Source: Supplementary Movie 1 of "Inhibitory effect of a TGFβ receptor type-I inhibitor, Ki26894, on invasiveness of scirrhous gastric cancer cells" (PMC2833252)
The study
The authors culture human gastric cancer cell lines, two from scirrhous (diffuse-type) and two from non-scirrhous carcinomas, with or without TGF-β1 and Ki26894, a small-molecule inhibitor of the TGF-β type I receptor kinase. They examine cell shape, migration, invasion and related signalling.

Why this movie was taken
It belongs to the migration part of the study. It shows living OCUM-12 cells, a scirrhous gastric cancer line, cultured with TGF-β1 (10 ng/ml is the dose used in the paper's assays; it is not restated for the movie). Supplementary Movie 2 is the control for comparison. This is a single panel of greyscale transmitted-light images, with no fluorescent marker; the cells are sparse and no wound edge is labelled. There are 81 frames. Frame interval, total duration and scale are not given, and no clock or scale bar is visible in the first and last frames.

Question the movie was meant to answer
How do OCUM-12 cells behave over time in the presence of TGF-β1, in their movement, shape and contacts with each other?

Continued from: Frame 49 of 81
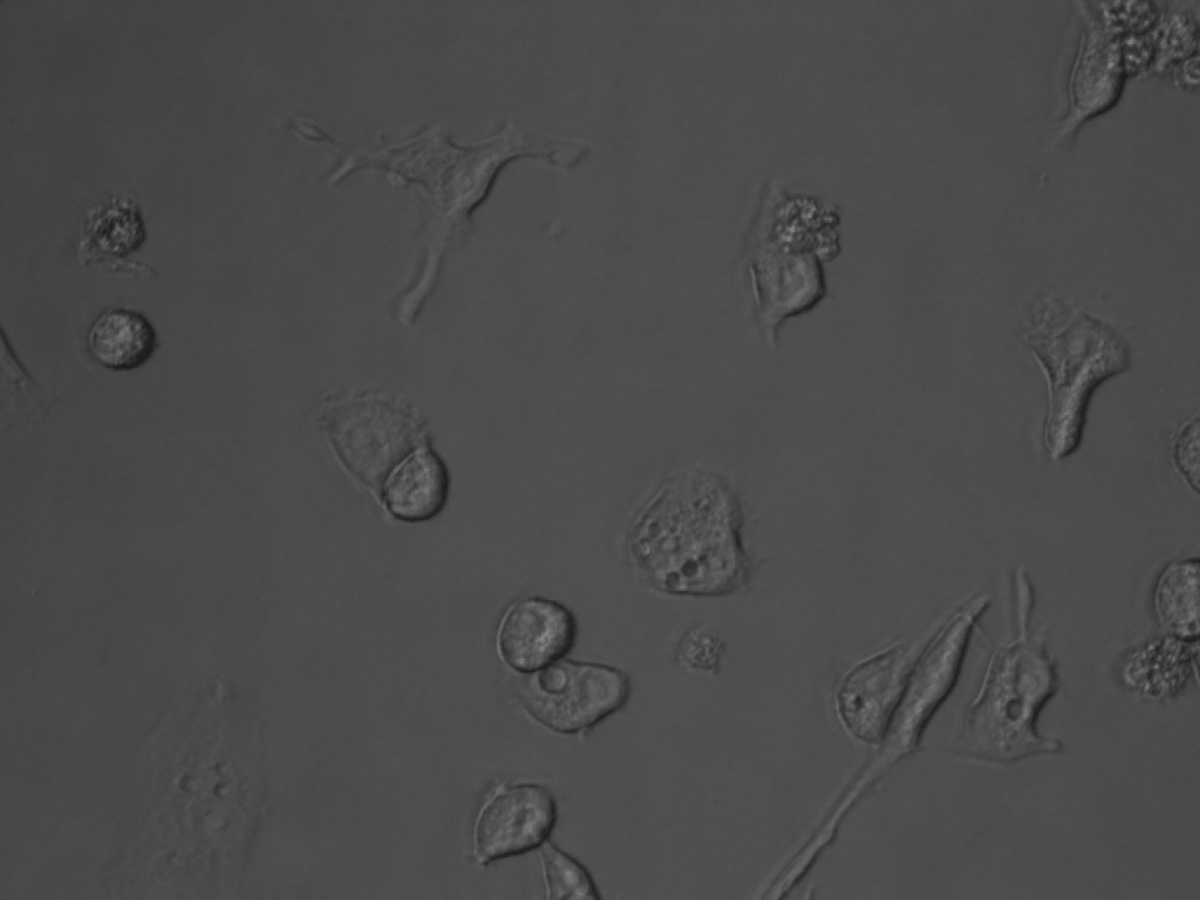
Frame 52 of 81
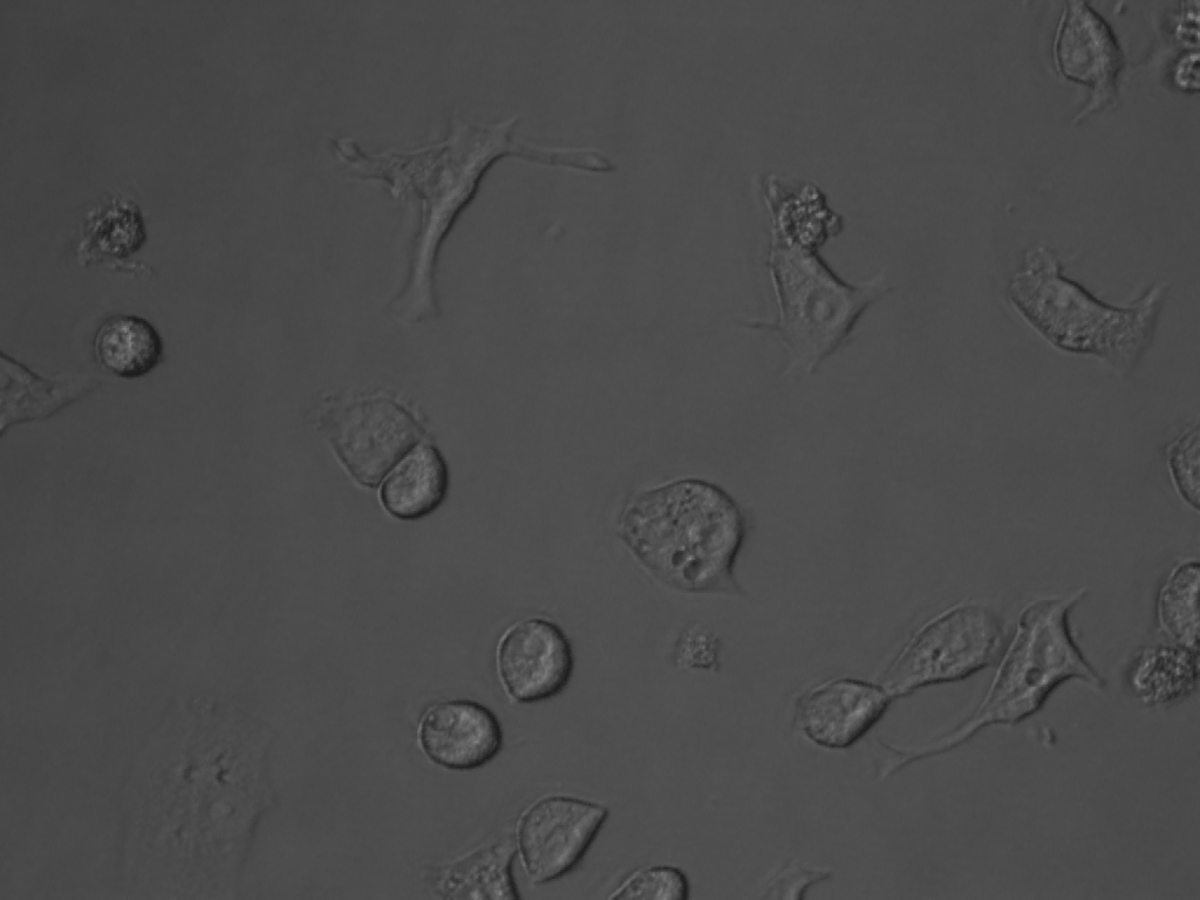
The tethered cell of the trailing pair reversed direction. Its front tip stayed near the follower while its body slid back along the long tail. The front then collapsed, the tail shortened into a stout rod, and the cell rounded up. Its rear anchorage probably outlasted the front, so contraction pulled the body backward. A narrow point still joins it to its partner, which flattened and moved up beside the follower. The follower drew out a long process toward the retreating cell, perhaps pulled through their earlier contact, and spread at its opposite end.

The leader absorbed its rear, then elongated crosswise with two opposed protrusive ends, so losing the tether did not give persistent travel.

The mobile cell rounded and left its partner again, the cargo-bearing cell respread, and the vacuolated cell contracted around one retained point. The multi-armed cell shortened one side arm: the arm's swollen tip, joined to the body by a thin strand, moved steadily inward while the opposite and lower arms held, so adhesions probably release separately in each arm. The straight-boundary pair held.

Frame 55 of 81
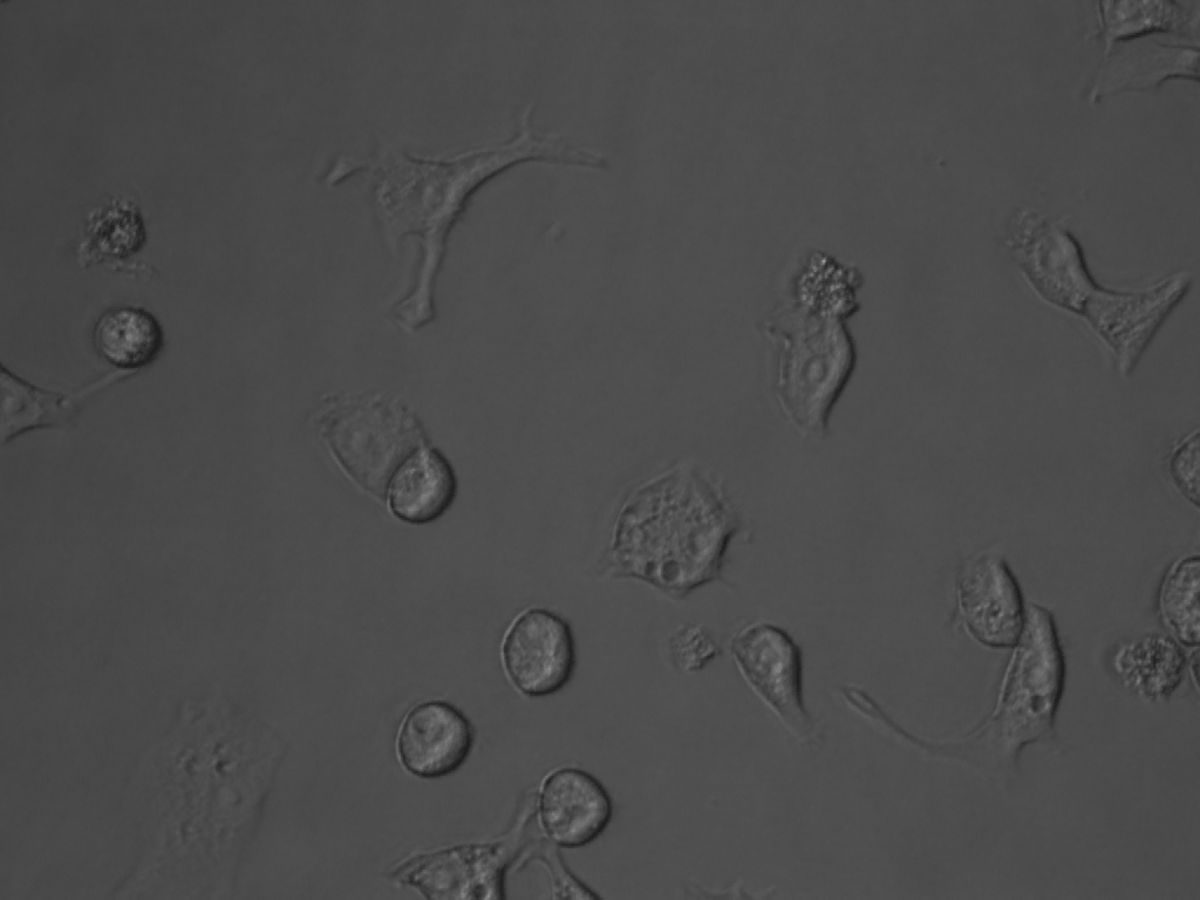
The reversed cell has repolarised and broken free in two steps. It rounded only briefly, then spread a new lamella on the side facing away from its partner. Their narrow link failed first, while its rear point still met the follower's long process. That contact then failed too, and the cell moved off with a tapered tail, while the process persisted as a thin thread with a swollen tip. A new front pulling against weak rear contacts would explain this order. Its partner did not follow but compacted against the follower's flank.

The leader's opposed ends have drawn its middle into a tight waist. It was one continuous sheet two frames earlier and only one half shows a nucleus, so this is probably a single cell being stretched by opposing traction.

The cargo-bearing cell withdrew its side arms and became tapered, carrying the granular body along. The vacuolated cell lost its last point, rounded, then respread with several pointed margins. The mobile cell moved farther from its old partner while staying round, so net movement does not require a flattened, spindle shape. The straight-boundary pair held.

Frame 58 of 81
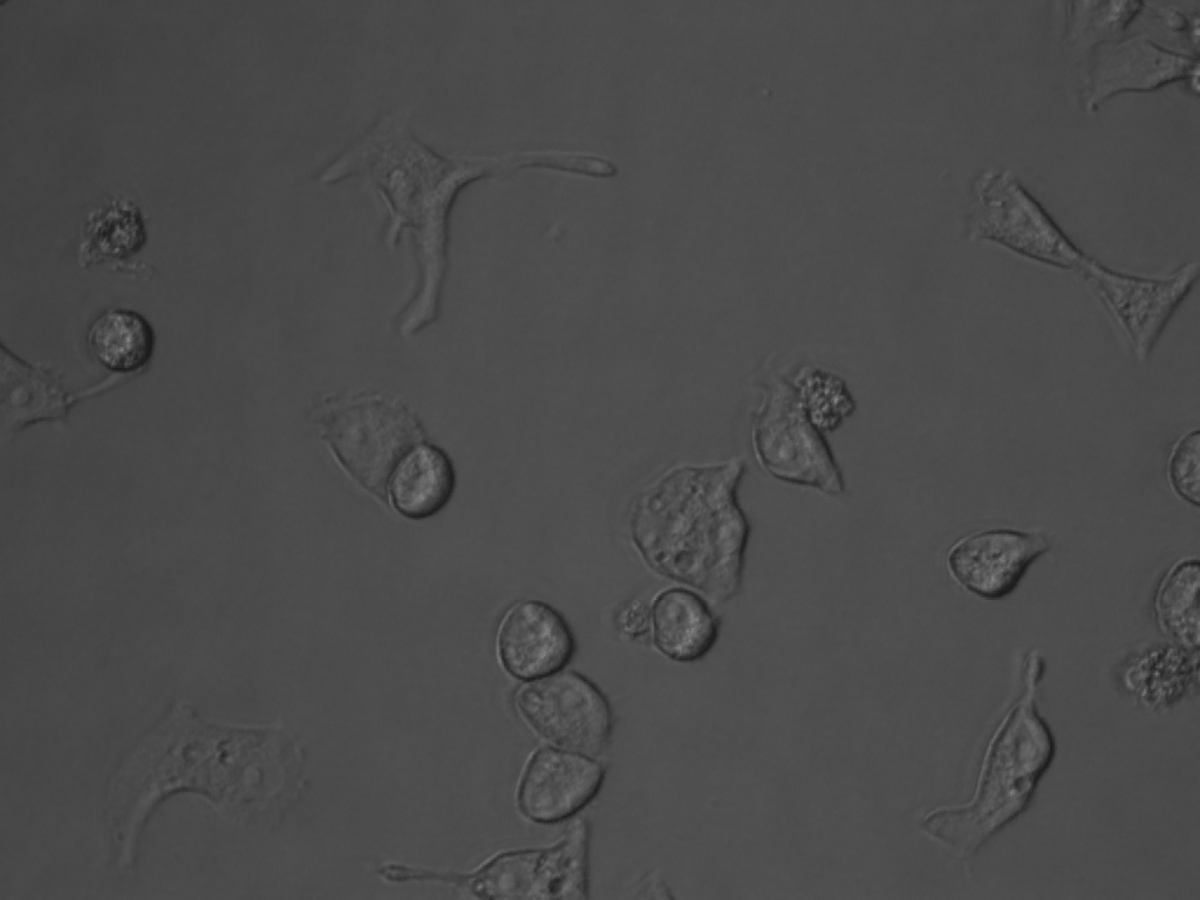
The follower's group has now come apart, while other cells gather into new contacts. The follower's link to its partner thinned to a point and broke: the follower kept a stub, and the partner shortened into a teardrop. I called the reversed cell's contact with the follower's process lost, but that cell's tail then lengthened back almost to the process tip, so a fine strand may have persisted. The tail then collapsed into a knob and the process was drawn in one frame later, as expected if contractile cells shorten once anchorage fails.

The reversed cell picked up a granular body, carried it along and rounded against the vacuolated cell. This is the body the spindle cell left behind early in the movie, so debris shed by one cell can be taken up on another. The cargo-bearing cell also approached the vacuolated cell, which swung its pointed margin toward it. The mobile cell flattened, returned to its partner and wedged in above the lower cell, forming a chain of three.

The leader's waist narrowed to a slender bridge between two spread halves. Only one half contains a visible nucleus and no other cell has joined it, so one overstretched cell remains the likelier reading. The straight-boundary pair held.

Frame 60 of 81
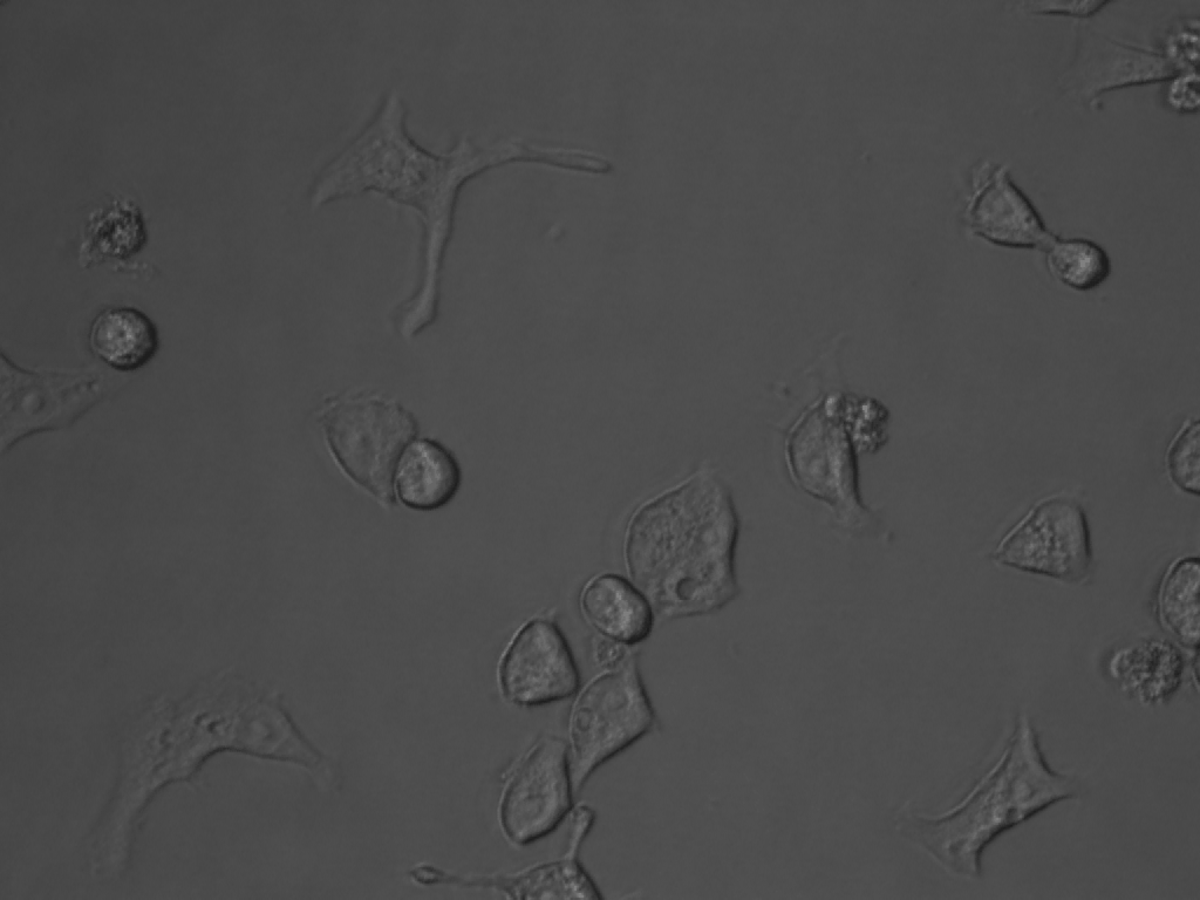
The chain of three is already loosening because the mobile cell is turning from a wedge into a migrating shape. It flattened, slid out from beneath its old partner and drew a tapered end along the lower cell's flank, leaving only a corner contact, if any, with the partner. That partner, compact until now, became angular, so it can spread too.

The reversed cell stayed round yet slid around the vacuolated cell's margin, carrying its granular body until this lay against the mobile cell. The vacuolated cell withdrew its pointed margin and respread as the cargo-bearing cell moved off, so that approach made no lasting contact.

The half of the waisted leader without a visible nucleus rounded into a ball within one frame, still joined by a short neck to the half that stayed spread. Its points let go together, so lost anchorage under cortical contraction probably explains this. Mitotic rounding is unlikely, because it would not spare the nucleus-bearing half.

The follower absorbed its stub and became multi-pointed, its former partner respread with its point reversed, and the straight-boundary pair held.

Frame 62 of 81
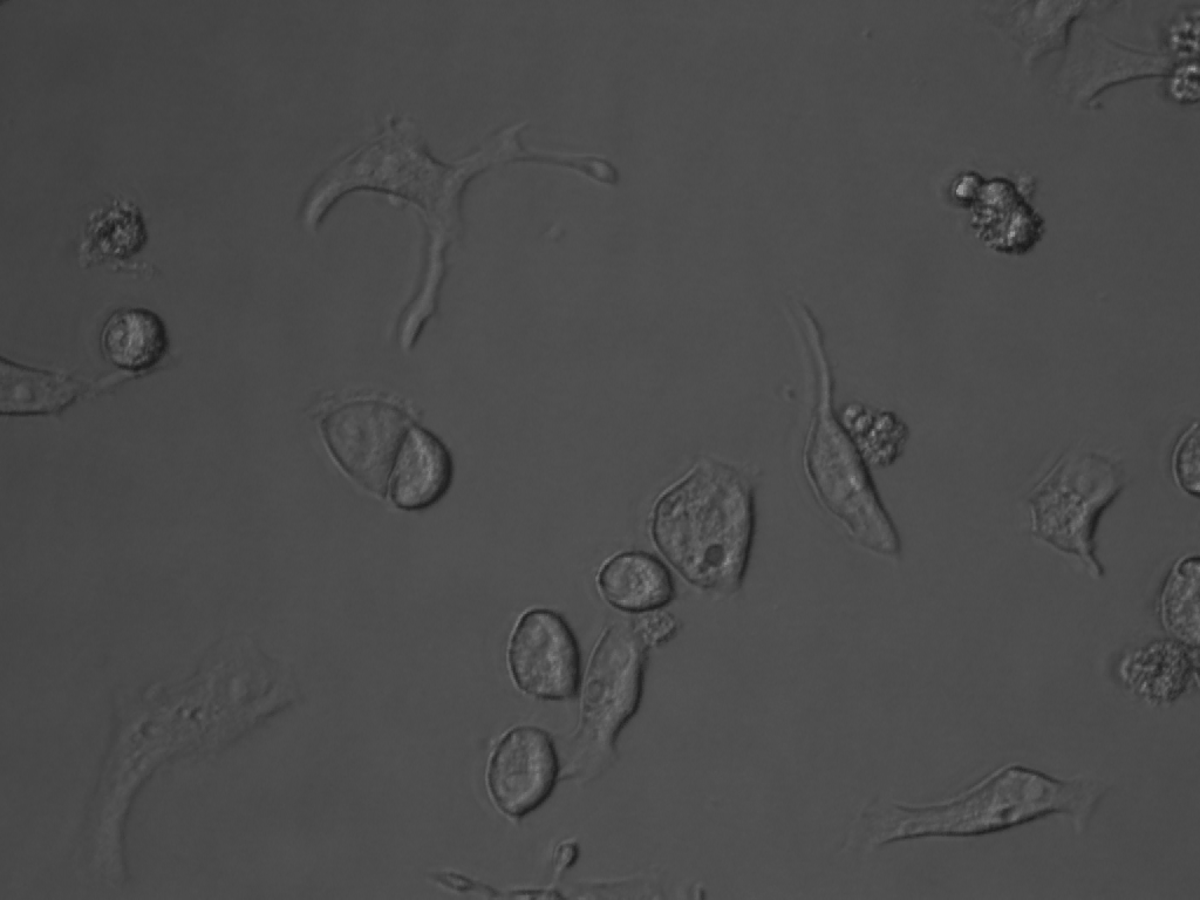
The waisted leader is dying. Its still-spread, nucleus-bearing half lost its lamella and rounded beside the other half within one frame, and by the next both had become a shrunken cluster of blebs. This looks like apoptosis, in which caspase-driven actomyosin contraction typically detaches and blebs cells. I would now read the first half's rounding as probably the start of this death. The near-simultaneous collapse of both halves fits one waisted cell. TGF-β1 can trigger apoptosis in some epithelial cells, but nothing here shows that it did.

Meanwhile the cargo-bearing cell became a spindle, advancing one end while a long tail formed behind. The mobile cell spread a thin margin toward the lower cell, keeping a fine contact as that cell and the old partner rounded. The granular body now lies between the mobile and reversed cells, perhaps passing between them. In the straight-boundary pair, the rounder cell flattened against its partner and broadened their contact, which supports true adhesion.

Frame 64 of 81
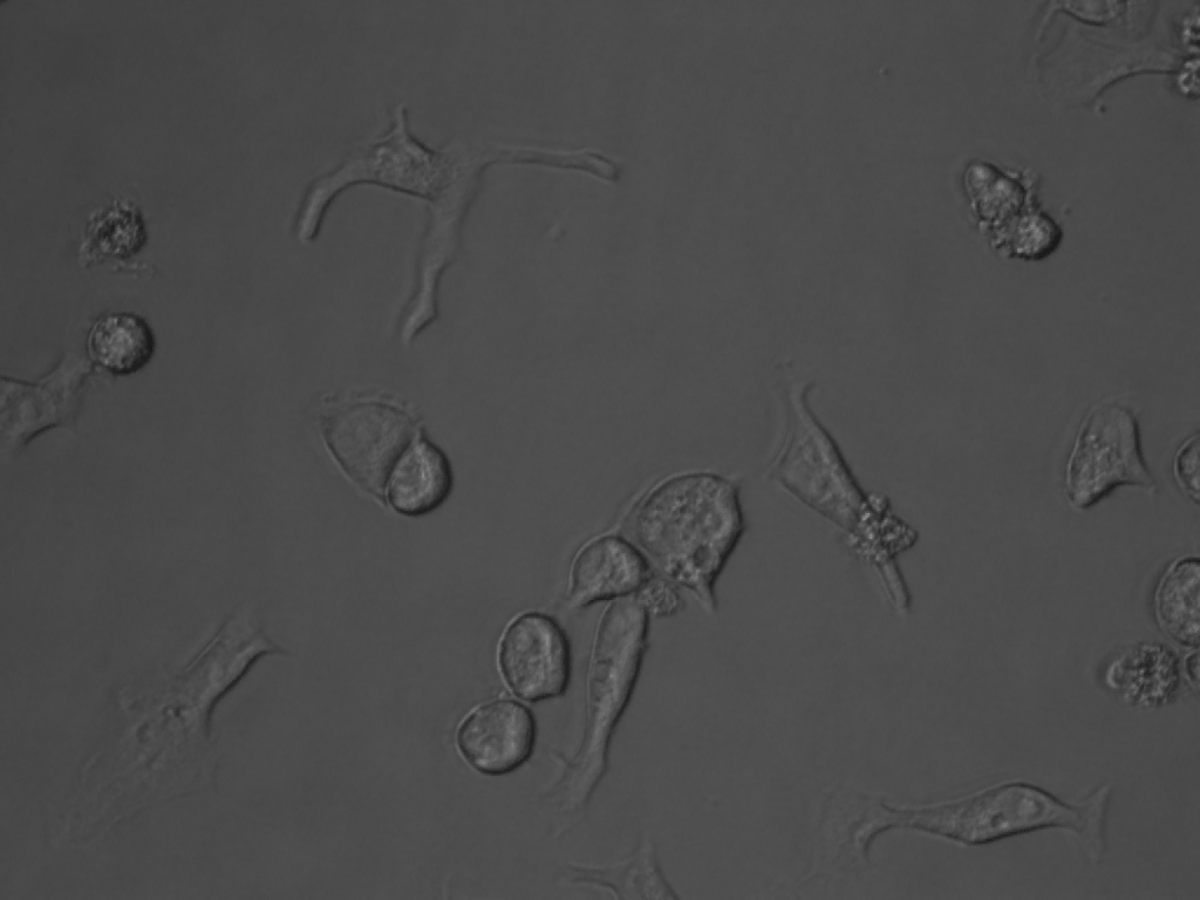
The mobile cell has broken its fine contact with the lower cell and stretched into a longer spindle. The lower cell then moved up to meet the old partner, both staying rounded, so the chain exchanged contacts instead of scattering outright. Net movement while round supports the earlier point that a spread shape is not required.

The reversed cell flattened briefly along the vacuolated cell, then shortened into a teardrop but stayed nestled there as its neighbour contracted too. This contact survives changes of shape in both cells.

The cargo-bearing cell appears to be reversing polarity. Its long tail shortened and that end broadened, while the former front thinned into a rod. The granular body shifted toward the rod, as expected if rearward cortical flow carries attached cargo.

The dying leader's blebs merged into two smooth, rounded lobes, which match the two halves of the waisted cell, and it did not respread. In the straight-boundary pair, the smaller cell rounded again, so the contact broadening was transient although adhesion held.

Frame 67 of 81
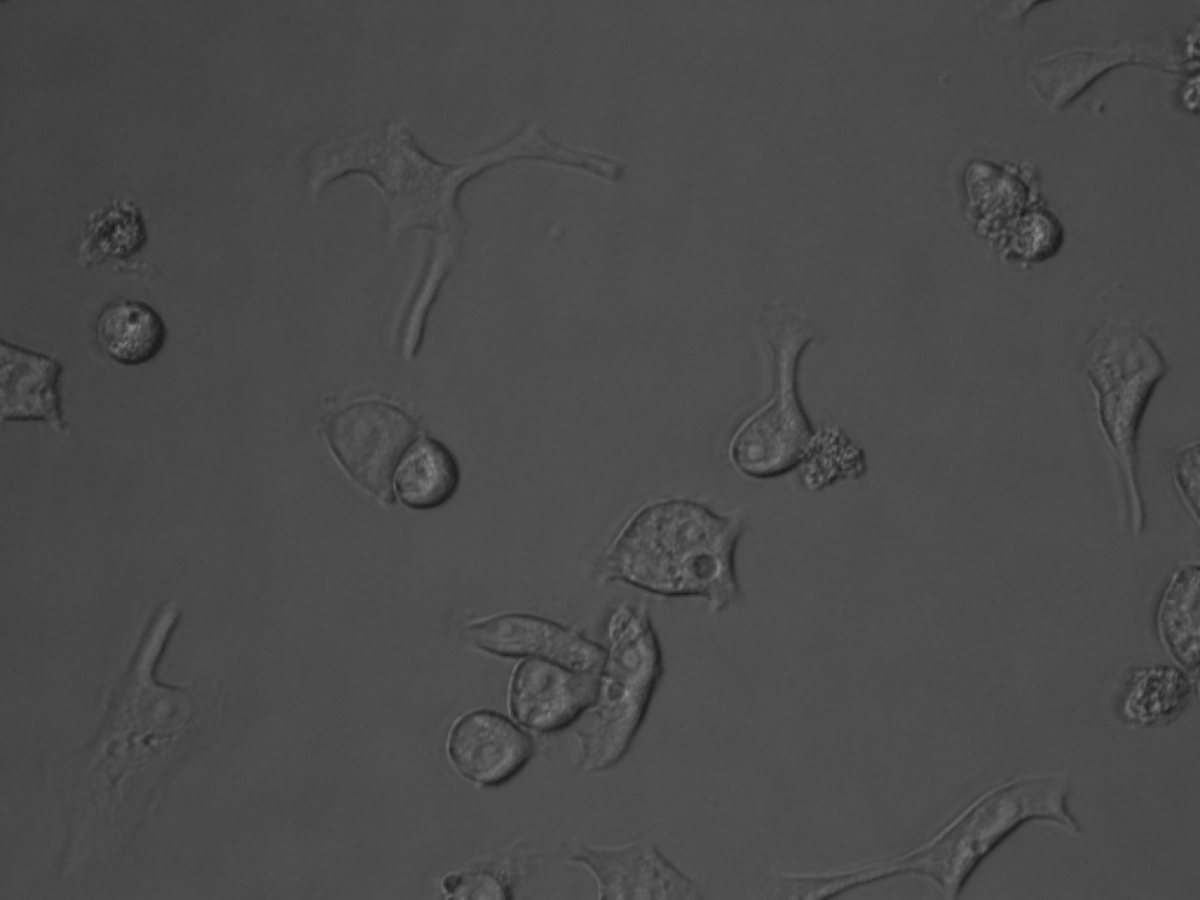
The central group has swapped contacts again. The reversed cell slid off the vacuolated cell, lengthened and settled between the old partner and the mobile cell's flank, so the contact I said survived shape changes was only temporary. The mobile cell first stretched, its top still against the vacuolated cell and a long tail behind. Within one frame it shortened from both ends, losing the vacuolated contact and broadening against the reversed cell and old partner. This abrupt collapse suggests that adhesions failed under myosin tension, after which it respread. The granular body travelled at the mobile cell's tip, which supports its transfer from the reversed cell.

The cargo-bearing cell's reversal did not hold: its rod retracted, it spread sideways toward the vacuolated cell, then it rounded on a stalk drawn from its once-broad end, whose flared tip is probably still anchored.

The multi-armed cell spread lamella between its anchored arms without travelling. The dying leader did not respread, and the straight-boundary pair held.

